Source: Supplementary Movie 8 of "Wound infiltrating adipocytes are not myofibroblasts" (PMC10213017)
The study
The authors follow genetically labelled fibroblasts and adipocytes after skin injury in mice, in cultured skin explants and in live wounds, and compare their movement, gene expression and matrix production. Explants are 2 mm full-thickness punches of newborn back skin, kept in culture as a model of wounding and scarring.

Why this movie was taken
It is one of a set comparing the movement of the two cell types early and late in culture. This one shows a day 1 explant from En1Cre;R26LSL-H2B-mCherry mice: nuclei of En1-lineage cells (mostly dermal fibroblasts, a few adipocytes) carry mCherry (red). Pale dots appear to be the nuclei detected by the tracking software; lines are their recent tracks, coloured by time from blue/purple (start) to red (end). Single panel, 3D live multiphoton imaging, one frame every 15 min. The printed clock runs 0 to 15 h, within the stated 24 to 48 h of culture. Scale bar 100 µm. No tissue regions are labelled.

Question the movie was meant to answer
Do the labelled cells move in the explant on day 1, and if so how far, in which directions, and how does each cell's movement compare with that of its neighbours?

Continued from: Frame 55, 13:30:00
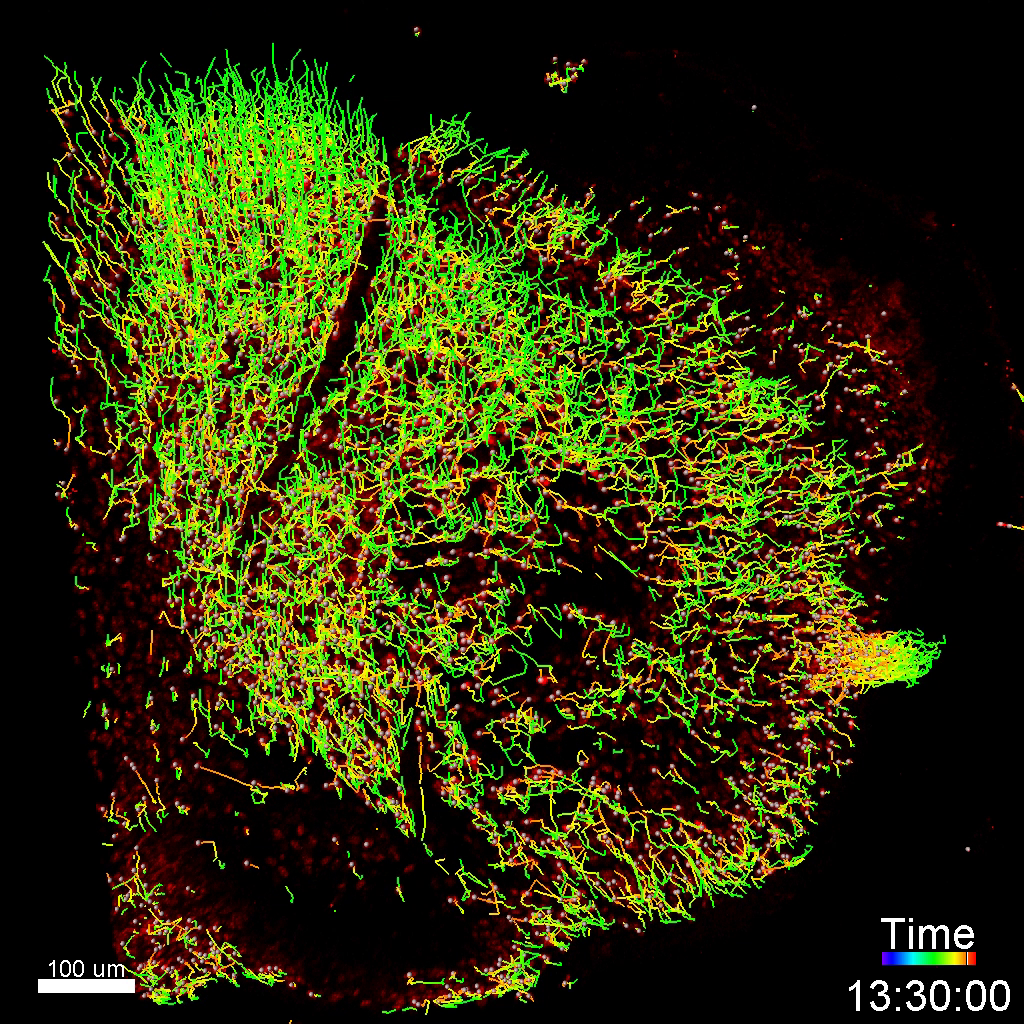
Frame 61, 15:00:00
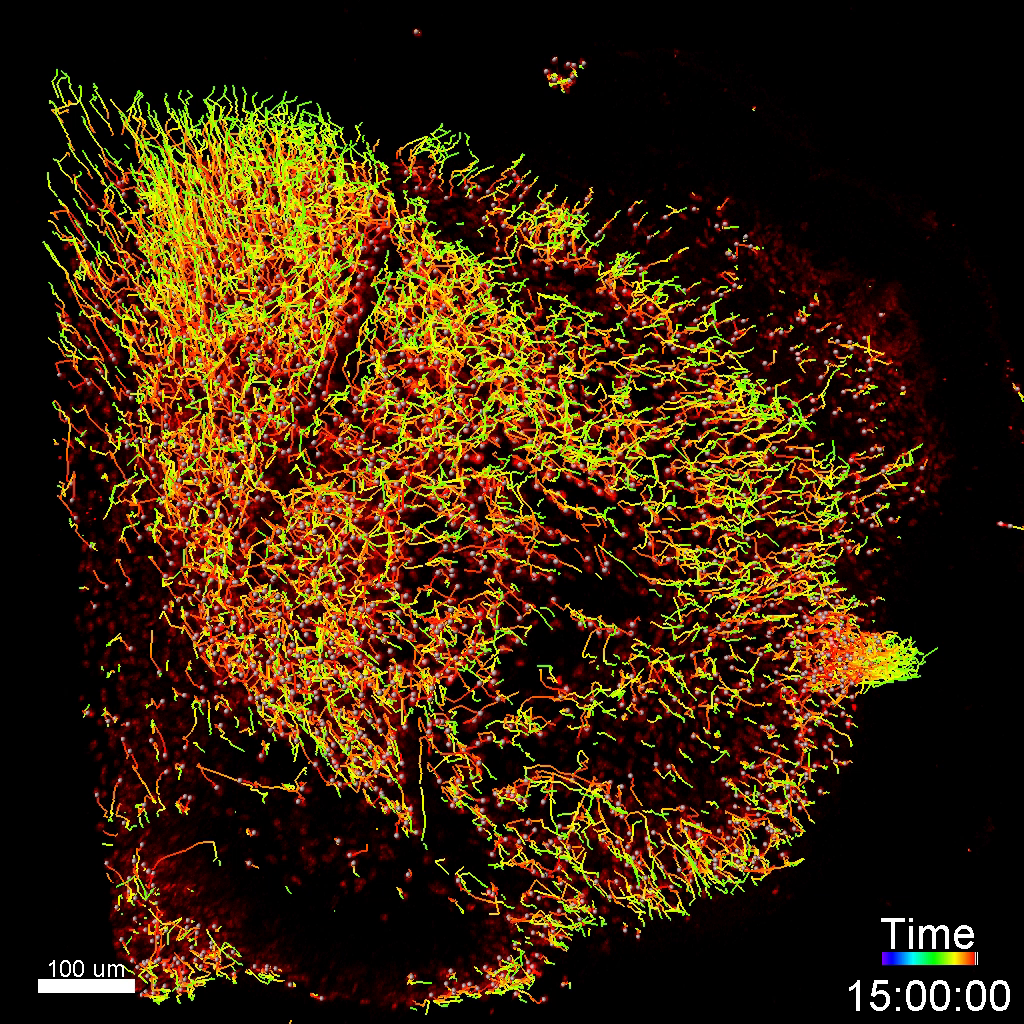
The dense side has shifted suddenly a second time. From 13:30 to 13:45 En1-lineage cells high on the flank move inward by 6 to 7 µm, and between 13:45 and 14:00 almost the whole dense side follows, sliding obliquely inward, away from the straight flank and the upper end, by about 11 to 15 µm, with only slower movement afterwards. The lower half moves with it, less far, and over the last 90 min even deeper cells near the cleft shift 15 to 30 µm with their neighbours, although their overlaid paths look mixed. The side rim keeps its own slow course. As at 8:00, so many cells moving at once fits a slip, bend or release of the tissue better than crawling, though its trigger is not visible. Path tails at the upper end lie about 40 µm further in, mainly because the segments from the 8:00 shift have expired.

In the same 15 min step, nuclei come into view along much of the cleft, most without long tracks leading in, and they stay. The moving sheet has therefore probably folded or slid so that a deeper layer or the cleft wall comes into view; mass crawling across it is unlikely.

The outlying cluster's leading cells have edged further into the rim, still as a group. Small parts of the large gap stay empty. Over 15 h, movement is therefore regional and largely shared between neighbours: slow inward travel, interrupted on the dense side by two abrupt shifts. Coupled migration and matrix contraction could both drive the slow part, and nuclei alone cannot separate them.

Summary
The explant behaves as a wounded tissue whose En1-lineage cells, probably mostly fibroblasts, move with their neighbours and draw its free margins inward. Fibroblasts are known to pull on collagen and on each other, so the movement of one cell can carry many. The side and lower rims moved in parallel from the start and came in by about 30 to 40 µm in 4 h, slowing from about 11 to 4 or 5 µm per hour by 8:00. Cells in the lower dense side shared a slow upward course from about 2:00, while the upper part stayed mixed until 7:00. The dense side then shifted abruptly as one sheet between 8:00 and 8:30, most at its upper end, carrying the lower cells back the way they had come. The upper end and flank went on inward at about 5 to 10 µm per hour, and a second abrupt shift, oblique and smaller, came at 13:45 to 14:00. An outlying cluster travelled to the rim and partly into it. The large gap became partly occupied but did not close. Nuclei show position only, so crawling and being carried by contracting matrix remain unseparated.

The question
Partly answered. The labelled cells clearly move on day 1. Rim cells covered about 30 to 40 µm in the first 4 h, the upper dense side came in by roughly 100 µm or more overall, about half of it between 7:45 and 8:45, and the outlying cluster's net shift was about 140 µm. Directions are mostly inward from the margins but differ by region and time. Neighbours usually share nearly parallel paths (2:00, side rim; 4:00 and 6:00, lower dense side; 8:15 and 14:00, whole dense side), whereas the upper dense side before 7:00 and cells around the cleft between the shifts are mixed. Much of the longest movement is sudden displacement of tissue, so long tracks there do not measure migration. Tracks show only recent hours, crowded nuclei may be mislinked, depth is flattened, and the straight flank is probably the limit of the imaged volume, so full distances and individual, active migration cannot be established.

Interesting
1. Twice the dense side shifts within 15 to 30 min, up to about ten times faster than the rim, while the opposite rim stays on its slow course. Stored tension may be released as the tissue slips or bends; related explants shrivel and relax periodically [PMC7648088]. The day 4 fibroblast recording moves together in its first hours but shows no such jump later. I am confident of the shifts, not the cause, and a disturbance from outside is possible. Collagen imaging at short intervals, with and without myosin inhibition, would test it.

2. One outlying cluster crosses to the explant as a group, while another small cluster beyond the upper edge hardly moves for 15 h. Matrix strands or adhesions may tether only the first. The contrast is clear and argues against sample drift; tethering is a guess. Imaging membranes and collagen, then cutting the link, would show whether the cluster is towed.

3. Nuclei appear along the cleft in the same 15 min step as the second shift, without long incoming tracks. A fold or deeper layer is probably carried into view. The coincidence is clear, the depth change is not seen directly; depth-resolved stacks with collagen signal would separate folding from invasion.

